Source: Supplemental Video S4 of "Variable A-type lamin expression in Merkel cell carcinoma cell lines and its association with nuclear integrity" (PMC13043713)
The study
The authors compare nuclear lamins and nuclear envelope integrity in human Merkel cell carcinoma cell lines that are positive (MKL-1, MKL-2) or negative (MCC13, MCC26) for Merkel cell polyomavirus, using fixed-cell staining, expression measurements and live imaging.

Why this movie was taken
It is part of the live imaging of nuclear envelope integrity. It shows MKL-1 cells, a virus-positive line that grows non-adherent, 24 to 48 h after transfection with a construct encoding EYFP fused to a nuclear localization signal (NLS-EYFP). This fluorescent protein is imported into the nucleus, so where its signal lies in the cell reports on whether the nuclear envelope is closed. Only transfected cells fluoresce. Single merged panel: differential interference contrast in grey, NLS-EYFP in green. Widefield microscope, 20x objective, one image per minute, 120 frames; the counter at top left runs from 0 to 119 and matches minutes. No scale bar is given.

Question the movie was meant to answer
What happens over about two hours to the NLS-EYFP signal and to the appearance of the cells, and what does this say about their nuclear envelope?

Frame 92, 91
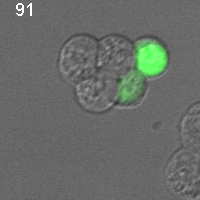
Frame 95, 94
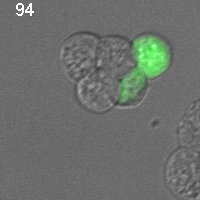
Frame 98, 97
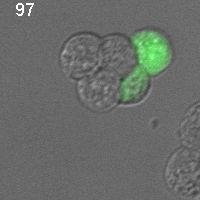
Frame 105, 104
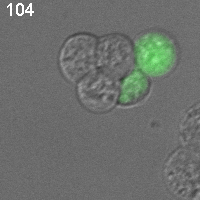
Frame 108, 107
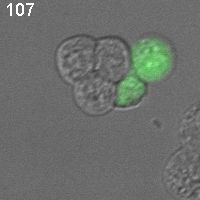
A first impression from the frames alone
Nuclear release, cell enlargement and loss of optical contrast occur together within minutes. Frames: between clock 91 and 94 the reporter fills the cell, the outline moves outward and the transmitted-light edge fades. Neighbouring edges stay firm. The cell then becomes a pale sphere by 104. Inference: one upstream failure, such as loss of ion and water balance, may swell the cell and burst the nucleus, rather than nuclear rupture being an isolated event that the cell later repairs. This changes what the reporter measures, because loss of containment here may be part of cell death. Mitotic entry with rounding and swelling remains an alternative.

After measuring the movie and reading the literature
Nuclear leak coincides with swelling of dying cell
In both virus-positive tumour cells seen losing their nuclear marker (2 of 2, one per movie), the cell begins to balloon and turn pale within a minute or two of the leak, so the "nuclear rupture" may be part of a swelling death, but which event causes the other is untested.

The cause is untested: images come once a minute and there is no dye, calcium, volume or DNA marker. What is seen is a coincidence in 2 of 2 virus-positive cells that lost nuclear containment.

In the MKL-1 movie the reporter is held in the nucleus for ninety minutes. From clock 91 the transmitted-light edge, measured without the green signal, moves outward, and in the same minute the clipped nuclear signal begins to collapse. Traced area goes from about 950 px to 1450 and then 1960; a two- to threefold volume gain is inferred if the cell is spherical. Edge contrast falls from -17.4 to -5.3. One measurement goes against the first reader: the neighbour's edge also weakens at 91-94 and recovers only partly, so focus contributes to the early fade, though the neighbour does not enlarge.

In the MKL-2 movie one reporter cell repeats it. Its edge, steady at 15.5-16.5 px, reaches 17.5 at clock 23 and 19 at 24, while nuclear signal measurably falls from 25. This hints at swelling first, but clipped green could hide an earlier leak, and most of the balloon grows later. The protein leaves that cell within about ten minutes. In MKL-1 most of it stays, so death there is inferred. One non-fluorescent MKL-2 cell also pales and swells from about clock 27-30. In the virus-negative movies, 11 flagged signal drops show footprints 0.94-1.08 of those before, with 10 recovering. That control is crude and from a different, adherent cell type.

The best reading is a swelling, lytic-type death that includes loss of nuclear containment. An upstream failure driving both is about as likely as not; rupture-first remains possible. Nothing need have torn: EYFP is small enough to equilibrate through pores if import stalls. Mitosis is unlikely, with no plate or division seen and reported volume loss toward metaphase.

The paper already gives the swollen, translucent look as a sign of death after rupture, chiefly for MKL-2, and titles this video rupture and cell death. Joint onset, swelling size and the reverse order were not found. Supplemental Fig. S11 could not be opened. Swelling before protein loss is known in pyroptosis, the nearest work, and envelope rupture in a swelling death in NETosis. Lamin-null fibroblasts rupture often yet rarely die, but lamin B1-deficient neurons link rupture to death. This is a new case of a known kind, useful as a caution about what irreversible rupture measured in these two cells.

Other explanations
1. Nuclear rupture first, then death (authors), about 30%. For: low lamin A; onsets inseparable; S3 balloon mostly grows after the leak. Against: edges begin moving by the time of the leak in 2 of 2; virus-negative cells survive release; 1 non-reporter cell swells similarly, though its nucleus cannot be read.
2. No tear: stalled energy-dependent import lets small EYFP equilibrate through pores; about 30%, as a sub-version of the best explanation and not additive. For: nuclear signal falls over minutes. Untested; needs a large reporter.
3. Mitotic entry, about 5%. No plate, furrow or division in 28 min; lasting contrast loss; PMC2198941 reports 20-50% volume loss from prophase to metaphase (adherent cells).
4. Flattening or focus without volume gain, about 8%. For: neighbour contrast dips at 91-94. Against: circular non-adherent profile, neighbour does not enlarge, S3 shows a balloon. Widefield dilution cannot separate them.
5. Light, culture or transfection stress as the trigger: untested; the non-reporter death argues only against a reporter-specific cause.

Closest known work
Nearest: PMC6294780 (opened): pyroptotic macrophages swell up to 50% from about 13 min before lysis, with full permeability to proteins only at rupture. Same: swelling before protein loss. Differs: inducer, cell type, no NLS-reporter leak in the passages read. Left as new: leak of a nuclear reporter beginning with the swelling, in 2 Merkel carcinoma cells.
- PMC13043713 (source, opened): same cells; swelling named as a sign of death after rupture; joint onset and reverse order absent.
- PMC6138659 (opened): NETosis; chromatin swelling tears the envelope and the cell rounds before membrane rupture. Same: envelope failure inside a swelling death. Differs: neutrophils, chromatin-driven.
- PMC6994697 (opened): lytic death shows swelling and low density. Differs: no nuclear containment readout.
- PMC7184752 (opened): review; envelope leak as target and mediator of apoptosis. Differs: no ballooning.
- PMC7529418 (opened): review; lamin-null fibroblasts rupture often, rarely die; but ruptures in lamin B1-deficient neurons are linked to death, which supports the rival.
- PMC2198941 (opened): mitotic volume loss.

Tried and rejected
- Green area as cell size: rejected, reporter filling the cytoplasm enlarges it without swelling.
- First polar tracker: drifts to the dim cell from about clock 102; replaced. A check tracker fails from 106.
- Dim/bright split fails from 108-112: no per-cell bleaching or transfer claim.
- Fluorescence dilution as proof of volume gain: rejected, flattening gives the same.
- Ordering swelling and leak: unresolved in S4; S3 edge lead of 1-2 min not trusted because green is clipped.
- Counting all S3 balloons: other ghosts are visible but source cells and onsets unclear; only 1 non-reporter cell counted.
- Opening Fig. S11: refused.

